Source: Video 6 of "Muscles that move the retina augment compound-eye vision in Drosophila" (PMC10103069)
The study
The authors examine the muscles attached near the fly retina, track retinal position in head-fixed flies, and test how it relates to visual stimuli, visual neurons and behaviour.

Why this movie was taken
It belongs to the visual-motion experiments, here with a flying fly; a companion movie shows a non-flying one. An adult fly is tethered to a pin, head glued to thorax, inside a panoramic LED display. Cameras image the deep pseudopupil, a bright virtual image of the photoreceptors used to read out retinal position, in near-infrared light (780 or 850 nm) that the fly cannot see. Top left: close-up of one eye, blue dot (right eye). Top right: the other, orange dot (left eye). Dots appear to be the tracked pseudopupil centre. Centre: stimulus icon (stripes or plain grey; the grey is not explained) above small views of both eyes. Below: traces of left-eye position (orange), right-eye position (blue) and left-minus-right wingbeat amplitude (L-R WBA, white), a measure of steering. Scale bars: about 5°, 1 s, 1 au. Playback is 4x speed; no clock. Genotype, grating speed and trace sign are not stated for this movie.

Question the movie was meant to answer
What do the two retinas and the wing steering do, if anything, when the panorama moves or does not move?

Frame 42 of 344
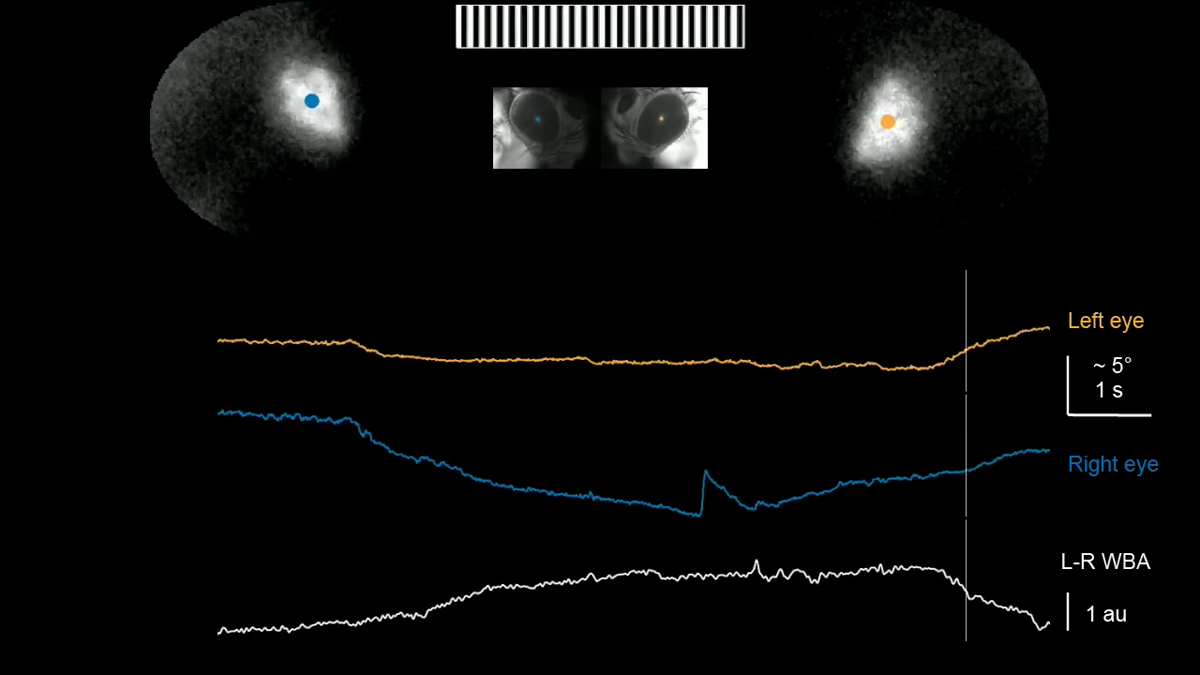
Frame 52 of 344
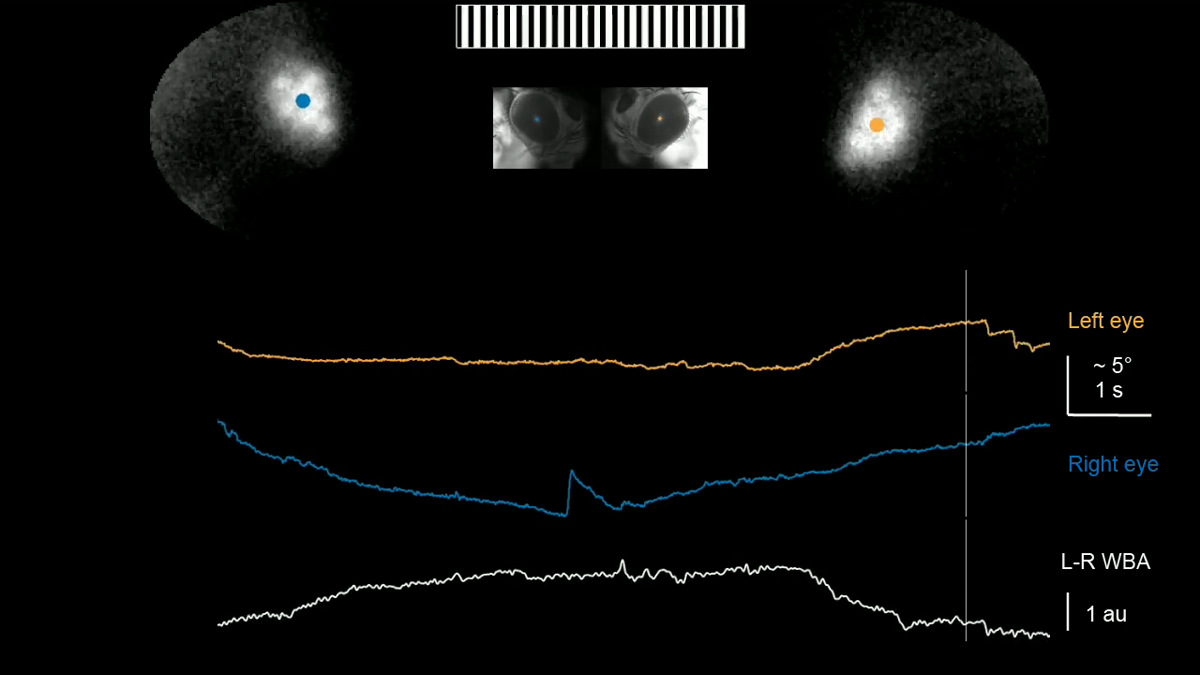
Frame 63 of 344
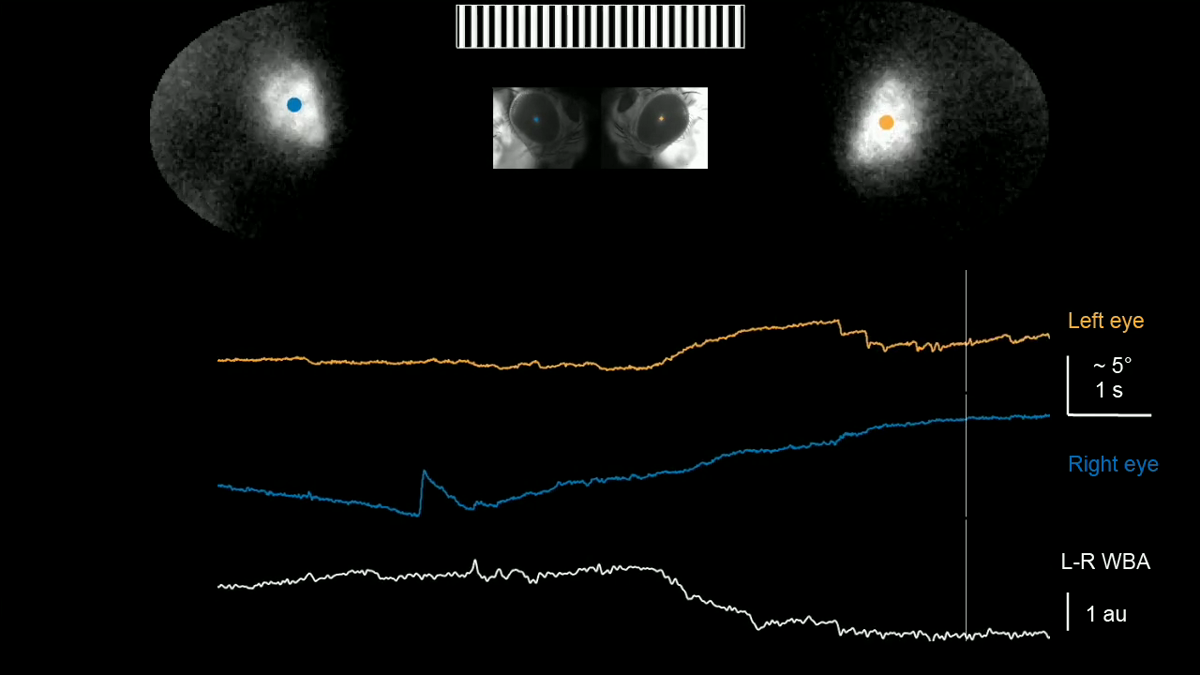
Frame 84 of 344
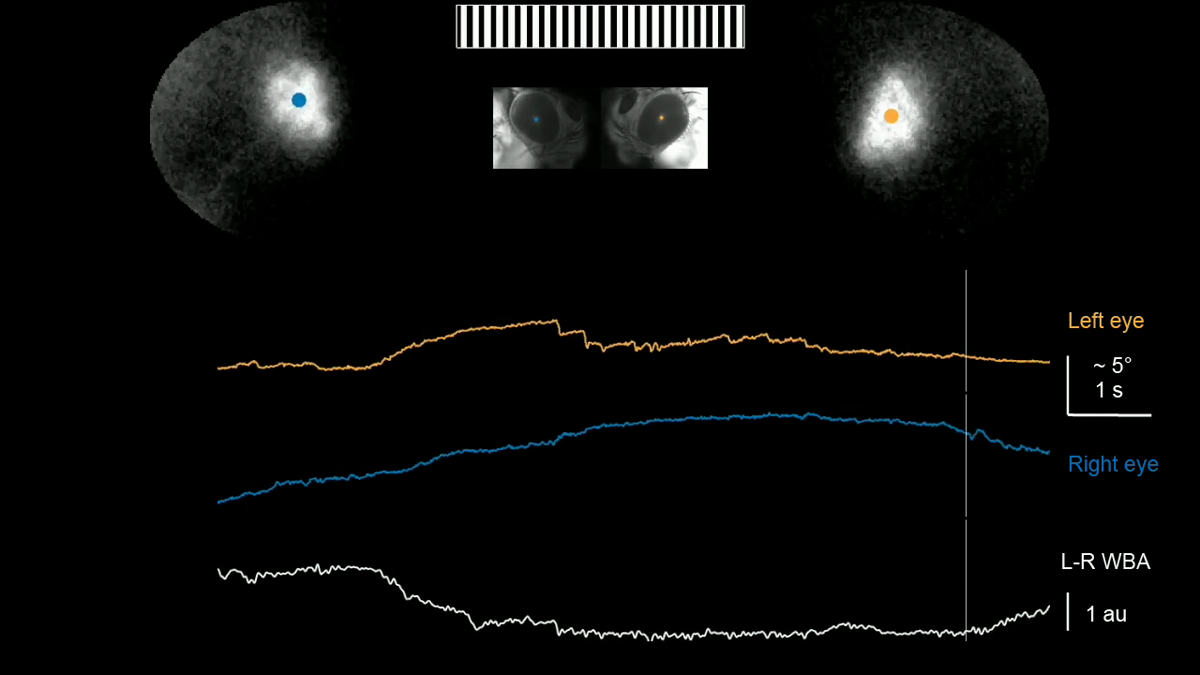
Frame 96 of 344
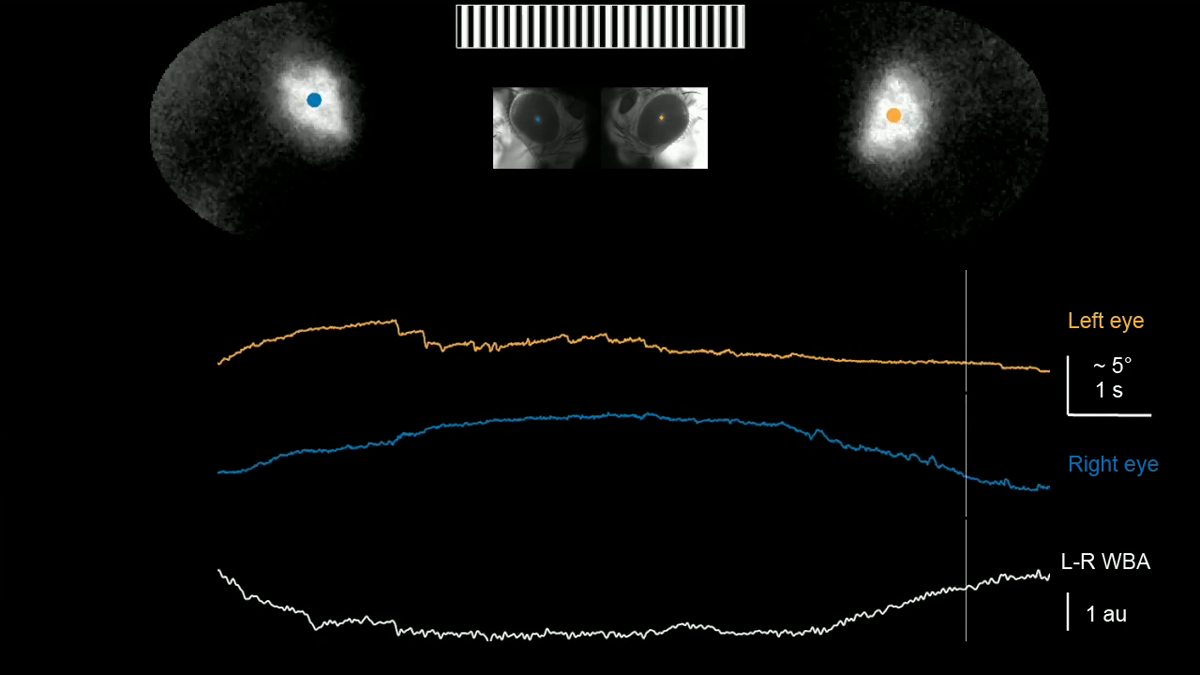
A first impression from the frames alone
Fast retinal resets during motion are almost all outward, whichever way the grating drifts, so they bias both eyes toward convergent gaze. Seen: the retina being led toward the midline makes most resets, and these snap it outward. The other retina, drifting outward, hardly ever makes an inward reset. Its fast steps, when present, are also outward (for example the right jump in frame 133, the right jump at the first left reset in frame 226, and the small right steps in frame 327). Established: lens inversion makes an outward photoreceptor shift turn gaze inward. Inference: these are not simply nystagmus quick phases, which should oppose the slow phase in each eye. Each event may carry a vergence-like component that moves both lines of sight toward the front. It could also reflect brief release of one dominant inward-pulling muscle. The conjugate steps in grey (frames 246-256) are the main exception.

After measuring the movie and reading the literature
One fly's retinal resets go mostly outward
In one tethered flying fruit fly watching drifting stripes, 40 of 42 clear, independent quick jumps of the retinas went outward, almost all in whichever eye the stripes were leading inward.

First, what is missing. The cause is untested: nothing here records a muscle or nerve. A position-matched test, which would separate an outward-biased generator from an eye that has simply run out of range, was not run. The grating result rests on one fly.

When stripes drift around a flying fly, both retinas drift and quick jumps interrupt the drift. In conventional nystagmus both eyes jump back against the drift, so the outward-drifting eye should jump inward. In the rebuilt traces, signed from the dots and aligned to the icon, it does not. Of 42 clear independent steps during stripes, 40 go outward (40 of 49 if returns are counted too). Leftward motion gives 24 left and 2 right outward steps; rightward motion gives 14 right and 0 left. The outward-led eye makes no clear inward step. The observation is confirmed, with limits: at a lower threshold the right eye shows 8 independent inward steps against 20 outward, and the conjugate steps in grey are real.

The vergence interpretation is only partly supported. Outward pseudopupil shifts do converge the optical axes by the paper's convention. The right eye takes a small outward step with left resets (18 of 24, mean 0.23 deg, p < 0.001), but the left eye does nothing with right resets (2 of 14, p = 0.81). The paper's ten-fly average for full-field flight also shows no companion step. A simpler reading is a mainly monocular, outward-biased jump, usually from an inward position. Limited outward range may add to the silence of the other eye, especially the left.

Movie 8 agrees in darkness (30 to 4 and 22 to 0), though a third of right-triggered events there have an inward left peak. In lit scenes it disagrees: 12 outward against 5 inward, often conjugate. The non-flying movies show no clear bias and few steps.

The source paper plots the same alternation in Figure 3b without stating it, and explains eye differences as trial-to-trial variation. Figure 4c shows outward pairs in darkness, but its Methods took velocity maxima only. Extended Data Figure 3 shows only stimuli that lead the right retina inward. Extended Data Figure 5, on tracking velocity, was not opened. Vergence in flies was already reported. What is left is a modest, testable point: count right-eye saccades of both signs under leftward motion across the existing flies.

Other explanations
1. Bilateral vergence command with each reset (the finding's reading), ~15% as main account. For: outward companion with left resets (18 of 24 above 2 px, p < 0.001); outward pairs on average in Fig 4c darkness and ED Fig 3b front-to-back and one-sided motion; Movie 8 dark, mean companion outward (L-triggered 4.9 px, p < 0.001; R-triggered 13.0 px, p < 0.001). Against: companion absent for 14 right resets (p = 0.81); none on average in full-field rightward flight, ED Fig 3b top, and outward (same-direction, conjugate) left step in quiescent ED Fig 3a top is rightward, i.e. inward for the left eye; in Movie 8 dark 36% of right-triggered events have an inward left peak; lit companions are conjugate (-4.5 and -3.9 px, p <= 0.003).
2. End stop or small range of the outward-led eye, ~25% as the main account of its silence. For: left range only 1.5 deg in rightward motion, outward plateaus. Against: right eye sweeps 4.8 deg outward in leftward motion with no inward step; outward resets also start mid-range. No position-matched test was run.
3. Symmetric nystagmus with trial-to-trial variation (paper's wording), ~5%: the pairing recurs in Fig 3b.
4. Tracking or display artefact, <3%: dots and traces agree; noise 1-1.4 px.

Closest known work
Nearest: PMC10103069 (opened, the source). Same: outward resets in the inward-led eye (Fig 3b), outward pairs in darkness (Fig 4c). Left as new: the explicit count that clear resets are outward-biased, and that the outward-led eye made no inward reset. 
PMC4126468 (opened, passages): review; cites Franceschini et al. 1991 'Vergence eye movements in flies' and MOT and MOS firing drops that are not always synchronous; nothing in those passages on optokinetic resets by eye and direction. The 1991 abstract was not reached. 
PMC7618497 (opened, passages): zebrafish conjugate OKR fast phases versus convergent saccades; a contrast, not a fly. 
PMC9262929 and PMC8209155: abstract openings only; blowfly head nystagmus, zebrafish saccade coding.

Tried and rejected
Integer-shift stitching blurred the steps; replaced by non-overlapping strips. The first icon crop missed the stripes and returned grey throughout; corrected in a check. A claim that the jump is outward-only was dropped because inward steps exist at 4 px, in grey and in Movie 8 lit. A claim of paired vergence in both directions was dropped (right-triggered p = 0.81; pooled p = 0.05 and 0.19). Permutation p values treat events as independent, and the companion peak fractions have no null of their own. Literature searches cover open PMC titles and abstracts only. An earlier remark of mine that figure files came in a different order was wrong and is withdrawn.

